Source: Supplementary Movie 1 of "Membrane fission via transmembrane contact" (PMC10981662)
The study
The authors combine fluorescence microscopy, cryo-electron microscopy and theory to ask how an extra, surrounding membrane affects the mechanics of membrane remodelling. They use a cell-free, protein-free model: thin lipid tubes with either a single membrane or two membranes, one tube inside the other.

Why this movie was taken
It is the real-time example of a double-membrane tube exposed to osmotic stress. Tubes hang freely between lipid reservoirs on micropillars in a hypotonic buffer (1 mM Hepes), and the chamber is perfused with a hyperosmotic solution (1 M trehalose). The moment of solution arrival is not stated. The signal is the fluorescent lipid RhPE, shown in grey; total fluorescence per unit length reports how much membrane is present along the tube. The two membranes carry the same dye and are not separated by colour. There is one image strip at left, with the clock and scale bar on black at right. The 20 frames run from 0.0 to 5.7 s, about 0.3 s apart. Scale bar 4 µm.

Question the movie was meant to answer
How does the fluorescence of a double-membrane tube change over time and along its length under osmotic stress?

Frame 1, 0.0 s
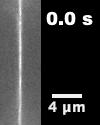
The system is a double-membrane nanotube: one cylindrical lipid bilayer nested inside another, hanging freely between lipid reservoirs on micropillars outside this view. With no proteins present, its shape is set by lipid mechanics: bending stiffness favours a wider tube, membrane tension a narrower one, and any pressure difference across each bilayer shifts that balance. Lipid can flow between tube and reservoirs, while water crosses bilayers far faster than trehalose does. Perfusing 1 M trehalose should therefore draw water out of the lumen, and perhaps from the gap between the membranes. The experiment asks how the nested pair accommodates that volume loss. Since RhPE labels both bilayers, signal per unit length reports their combined membrane, not which one changes.

At 0.0 s the tube is intact and taut, running as a nearly straight, continuous line. Membrane is spread along all of it but not quite evenly: a spot near one end carries about 20% more RhPE than its neighbours, and a short stretch in the other half about 15% less. These could mark a little extra membrane and a slightly narrower or poorer stretch, though one frame cannot exclude noise. The modest dimming toward the ends could reflect focus or illumination. The tube's apparent width is probably set by optical blur, so its radius cannot be read directly. It looks unstressed, although the solution's arrival time is unknown.

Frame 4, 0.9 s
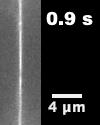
The double-membrane tube holds its shape through this first 0.9 s. It stays continuous and nearly straight, and RhPE signal along it shows no sustained rise, fall or new bead beyond frame-to-frame flicker. Neither large-scale loss of membrane to the reservoirs nor its gathering into swellings is therefore detectable yet. The tube barely shifts sideways, which suggests it remains under tension and little disturbed by the perfusion flow.

Two built-in irregularities recur from frame to frame, so they belong to the tube or its imaging rather than to noise. The brighter spot near one end keeps its place and size; it could be extra membrane or an attached lipid particle. The stretch in the other half stays about 15% dimmer than its surroundings, which could mean a slightly narrower tube or locally less membrane. Neither grows, so I would not call them an osmotic response. Most simply, the trehalose has not yet reached an effective concentration here; a change in radius too small to alter the signal noticeably remains possible.

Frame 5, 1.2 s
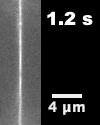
The double-membrane tube does not visibly respond between 0.9 and 1.2 s. It stays continuous and almost straight, RhPE signal along it remains within frame-to-frame flicker, and the faint bright spot near one end keeps its place without clearly growing, so membrane is neither draining measurably to the reservoirs nor gathering into swellings.

This extends the quiet baseline rather than showing that the tube resists osmotic stress, because the trehalose may still not have arrived in strength. At this tube's scale, the ratio of surface to volume is so high that water should cross the bilayers quickly once a gradient exists; any delay is therefore more likely set by solution delivery, or by the slower flow of lipid and water along the tube, than by permeation itself. Some water loss at nearly constant membrane area would also escape notice, since RhPE reports membrane rather than enclosed volume.

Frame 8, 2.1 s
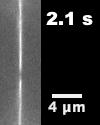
The double-membrane tube now loses membrane locally, the first change that stands out from the quiet baseline. The site is the stretch that has been about 15% dimmer than its surroundings since 0.0 s. It dims slightly further by 1.8 s, and by 2.1 s a length of about 1.1 µm there has fallen to roughly half its starting RhPE signal, while the flanking tube stays bright and in line. Signal still bridges the dim stretch, so the tube looks thinned rather than severed.

The trehalose has probably arrived: water leaving the tube would lower internal pressure and favour constriction. A nearly uniform stress can produce one narrow site if the cylinder becomes unstable, and here the instability probably starts where the tube was already narrower or poorer in membrane, with lipid and water moving into neighbouring segments. Both membranes may have narrowed together, or the inner tube may have broken and retracted inside an intact outer one; their shared dye cannot decide between these. Local defocus is less likely, given the sharp segments on either side, but one clear frame does not yet show that the thinning lasts.

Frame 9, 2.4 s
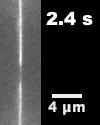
The thinning lasts and spreads, so the tube is undergoing a real, growing constriction rather than a flicker. In 0.3 s the dim stretch lengthens from about 1.1 to 2.2 µm. Its two edges move outward equally, each by about 0.5 µm, so the narrowing spreads from its starting site without being swept along by flow. RhPE there falls to a little over a third of its starting level but not to background. Membrane is therefore leaving this site and entering the flanks, both of which brighten slightly. The brighter spot on the longer flank has also moved about 0.3 µm away from the constriction, as if carried by that flow.

The depth of the loss is informative. If the tube held two membranes here, the outer one has the larger circumference, so losing only the inner should leave over half the signal. Less than half remains, so the outer tube has probably narrowed too, weakening the idea of inner breakage within an unchanged outer tube. A faint line still crosses the gap and the flanks stay straight and aligned, which favours a thin surviving tube over a complete break.

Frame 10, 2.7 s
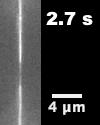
The constriction is spreading along the tube as a thinned segment that still bridges its neighbours. Between 2.4 and 2.7 s the dim stretch lengthens from about 2.2 to 2.9 µm, each boundary moving outward at 1.0 to 1.4 µm/s. Within it the RhPE line does not get fainter: it stays near 40% of its starting level while the segment grows. That weakens the idea of complete severing, since free ends would be expected to recoil or wander and leave no membrane between them.

The pattern suggests that narrow and wide states coexist, with fairly sharp fronts advancing into the wide tube instead of the whole tube shrinking evenly. The lipid given up flows away along the flanks: no bead forms at either front, but both flanks brighten, and the bright spot slides another 0.3 µm toward the nearer end, about 3 µm beyond the original 1 µm constriction. The thread's signal is below half that of the flanks, so the outer membrane has probably narrowed too. The inner tube could be constricted or collapsed inside it, or already broken and withdrawn, which would leave the outer free to collapse.

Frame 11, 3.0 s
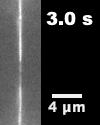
The thinned segment keeps lengthening, but more slowly, and it persists as a thread instead of pinching off. Between 2.7 and 3.0 s the dim stretch grows from about 2.9 to 3.3 µm, with each front moving outward by only about 0.2 µm. That is under 1 µm/s, though one interval with blurred edges is weak evidence for true slowing. If real, it could reflect viscous resistance as lipid and water are pushed into the flanks, or a falling driving force. The bright spot's drift toward its end shrinks as well, to about 0.1 µm, as expected if it is carried by lipid leaving the constriction.

RhPE still traces a continuous line through the gap, faintest near its centre, where the constriction began, and similar on either side of that point. Since this place was already dimmer before constriction, the thread keeps about the same fraction of its starting signal along its length. A thread that survives while its ends advance suggests a narrow state held open by bending stiffness. Whether it contains both membranes or one remains unresolved. No bead forms at either front, so expelled lipid still seems to spread along the flanks.

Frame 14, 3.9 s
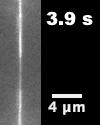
The thinned segment is settling into a narrow tube of steady membrane content as its two fronts move apart. Between 3.0 and 3.9 s it lengthens from about 3.3 to 4.1 µm, each front advancing at 0.4 to 0.5 µm/s on average and most of that before 3.6 s. The slowing suspected earlier is therefore real, and the near-symmetry argues against perfusion flow pushing the fronts one way.

RhPE along the thread holds near 40% of its starting level, with its faintest point still at the original constriction site. Length changes while depth does not, as expected of a narrow cylinder growing at its ends rather than a neck thinning toward breakage. The abrupt steps to the bright flanks fit both membranes narrowing together, or the ends of a severed inner tube retracting inside a narrowed outer one. A third candidate is an inner tube collapsed into a thin lipid filament: theory for tubes under high tension predicts that such a collapsed region can lengthen before it breaks (PMC11617631). Total signal cannot choose between these. Flank brightening has levelled off too, and within view it accounts for only about half the lost signal; the rest has probably passed toward the reservoirs, with some loss to bleaching.

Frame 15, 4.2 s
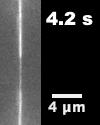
The narrow segment has almost stopped lengthening. Between 3.9 and 4.2 s it stays near 4.2 µm, with neither front moving by more than its edge blur, while RhPE still traces a thread joining the aligned flanks. The spreading that began at over 1 µm/s has thus slowed to little or nothing, though one interval cannot separate a stall from a pause.

The narrow and wide states may be approaching mechanical balance, with tension and pressure no longer favouring one over the other. Alternatively, drag on lipid and on water trapped between the membranes may have made further movement too slow to see. A severed inner tube could also slow this way as it retracts, so these pictures remain unresolved.

The thread is neither deepening nor refilling: it keeps the same RhPE level and the same faintest point, at the original constriction site. It shows no sign of progressive pinching, but that steadiness does not rule out a sudden break.

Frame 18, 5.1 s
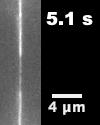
The narrow segment now nearly holds its length, so the near-stall at 4.2 s was more than a momentary pause. Over 0.9 s the dim stretch grows from about 4.2 to perhaps 4.5 µm, a gain close to the edge blur, so each front moves at no more than about 0.2 µm/s. RhPE still traces a thread joining the straight flanks, and no bead gathers at either front. The bright spot is nearly at rest too, about 1.1 µm from where it began, so lipid flow along its flank has largely ceased.

Wide and narrow tube may thus be near mechanical balance, or creeping against drag from lipid and trapped water; a severed inner tube whose retraction has nearly run out would look similar. The thread's faintest part remains near its middle, where constriction began, within flicker of a weak signal. It has stayed at about 40% of its starting level since soon after 2.4 s, so the narrow state is persistent, whatever membranes it contains.

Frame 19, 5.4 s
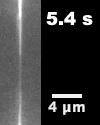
The quasi-steady state abruptly ends, and the thread and both flanks lose membrane together. The thread's RhPE signal falls to about half its previous level. The flanks fade symmetrically on each side of it, so the low-signal region roughly doubles, from 4.5 to about 9 or 10 µm, within 0.3 s. The sharp fronts are replaced by ramps several micrometres long, from the dim middle to the bright outer tube. At the end nearer the bright spot the signal rises by about 40%, so membrane is moving outward from the constriction toward that end. The near-balance I suggested at 5.1 s was therefore temporary.

Two readings fit. Tension may have risen suddenly, pulling lipid out of thread and flanks alike. Or the tube may have broken and begun to recoil while this image was being exposed: a tube present for only part of the exposure would appear as a uniformly dimmed thread with ramped flanks, the outer parts being cleared last. The near-uniform halving along the thread makes the second attractive, but the exposure time is unknown and one frame cannot settle it. Surrounding haze and the tube's path are unchanged, so defocus or sideways motion is unlikely.

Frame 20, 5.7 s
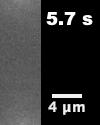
The double-membrane tube disappears from view within 0.3 s, most likely because it broke and its pieces recoiled toward the reservoirs. Neither the RhPE thread nor the bright flanks remain: signal along the former path is at background, except a trace near the outermost ends. Clearing about 16 µm this quickly requires tens of µm/s, far faster than the earlier fronts, which fits release of membrane tension rather than continued thinning.

The thread was probably bearing load until about 5.4 s, with at least one membrane, presumably the outer, continuous. Slow constriction and final fission would then be separate steps. The fading at 5.4 s was probably the opening of the break, caught during the exposure or just before it.

The break itself is not resolved. Sideways drift or loss of focus is unlikely: no displaced or blurred line remains, the tube had hardly moved sideways before, and the diffuse haze near both ends is unchanged. In the same study's flow experiment, a tube also vanishes between images 0.2 s apart while its neighbour stays in focus, so such abruptness is typical of rupture. Whether the inner tube broke earlier stays unresolved.

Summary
Two nested lipid bilayers form a tube whose radius reflects bending stiffness, membrane tension and the pressure across each membrane. Trehalose outside draws water out, favouring narrowing, while lipid can move along the tube and into the reservoirs. From 0 to about 1.5 s the tube stayed continuous, and RhPE showed no change beyond flicker. One stretch was about 15% dimmer throughout, and constriction began there: by 2.1 s about 1 µm had lost half its signal. The narrow segment reached about 3 µm at 2.7 s and 4.1 µm at 3.9 s, both fronts moving outward almost equally, then nearly stalled at 4.2–4.5 µm until 5.1 s. Its signal held near 40% of the starting level. Both flanks brightened, and a bright spot slid about 1 µm away from the constriction, showing lipid flowing outward. At 5.4 s the thread halved and both flanks faded, and by 5.7 s the whole tube was gone, probably through fission and recoil. Stress that is probably similar along the tube thus acted first at a weak site, then spread. Solution arrival was not visible, so the osmotic cause rests on the experimental design.

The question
The movie answers this clearly for total membrane signal and only partly for mechanism. RhPE does not fall evenly: it stays near baseline (0–1.5 s), drops at one site (2.1 s), reaches about 40% and then widens rather than deepens (2.4–3.9 s) between flanks that brighten by roughly 5–15%. It nearly holds (4.2–5.1 s), falls along thread and flanks together (5.4 s) and disappears (5.7 s). Thus a low-membrane thread and a high-membrane tube coexist along one tube for about 3 s. The shared dye cannot show whether both membranes narrowed, the inner one collapsed, or the inner one broke and retracted. One tube, without an isosmotic control or a single-membrane tube, cannot establish causation or what the second membrane adds.

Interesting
First, the fronts slow from nearly 2 µm/s to almost zero while staying abrupt, and the drifting spot slows with them. This could mean drag from lipid and trapped water, or approach to balance between two tube states. I am confident of the slowing, unsure of the cause. Changing buffer viscosity or trehalose concentration while tracking fronts and spots would separate these.

Second, the thread keeps a fixed level, about 40% of its starting signal. Losing only the inner tube should leave over half, so the outer tube probably narrowed too; I am moderately confident, because blur and local background affect the number. Different dyes in each membrane, with cryo-electron microscopy of thinned segments, would show what the thread contains. Theory and cryo-electron microscopy by a related study suggest that at high tension the inner and then the outer membrane break in sequence (PMC11617631); this movie neither shows nor excludes that order.

Third, constriction starts where the tube was already dimmer, and the last visible image shows the thread halved with ramped flanks, as if recoil began during the exposure. Both rest on a single tube. Faster, wider-field imaging of many tubes, with isosmotic perfusion at the same flow rate, would test whether initial thin spots predict the site and how fission begins.

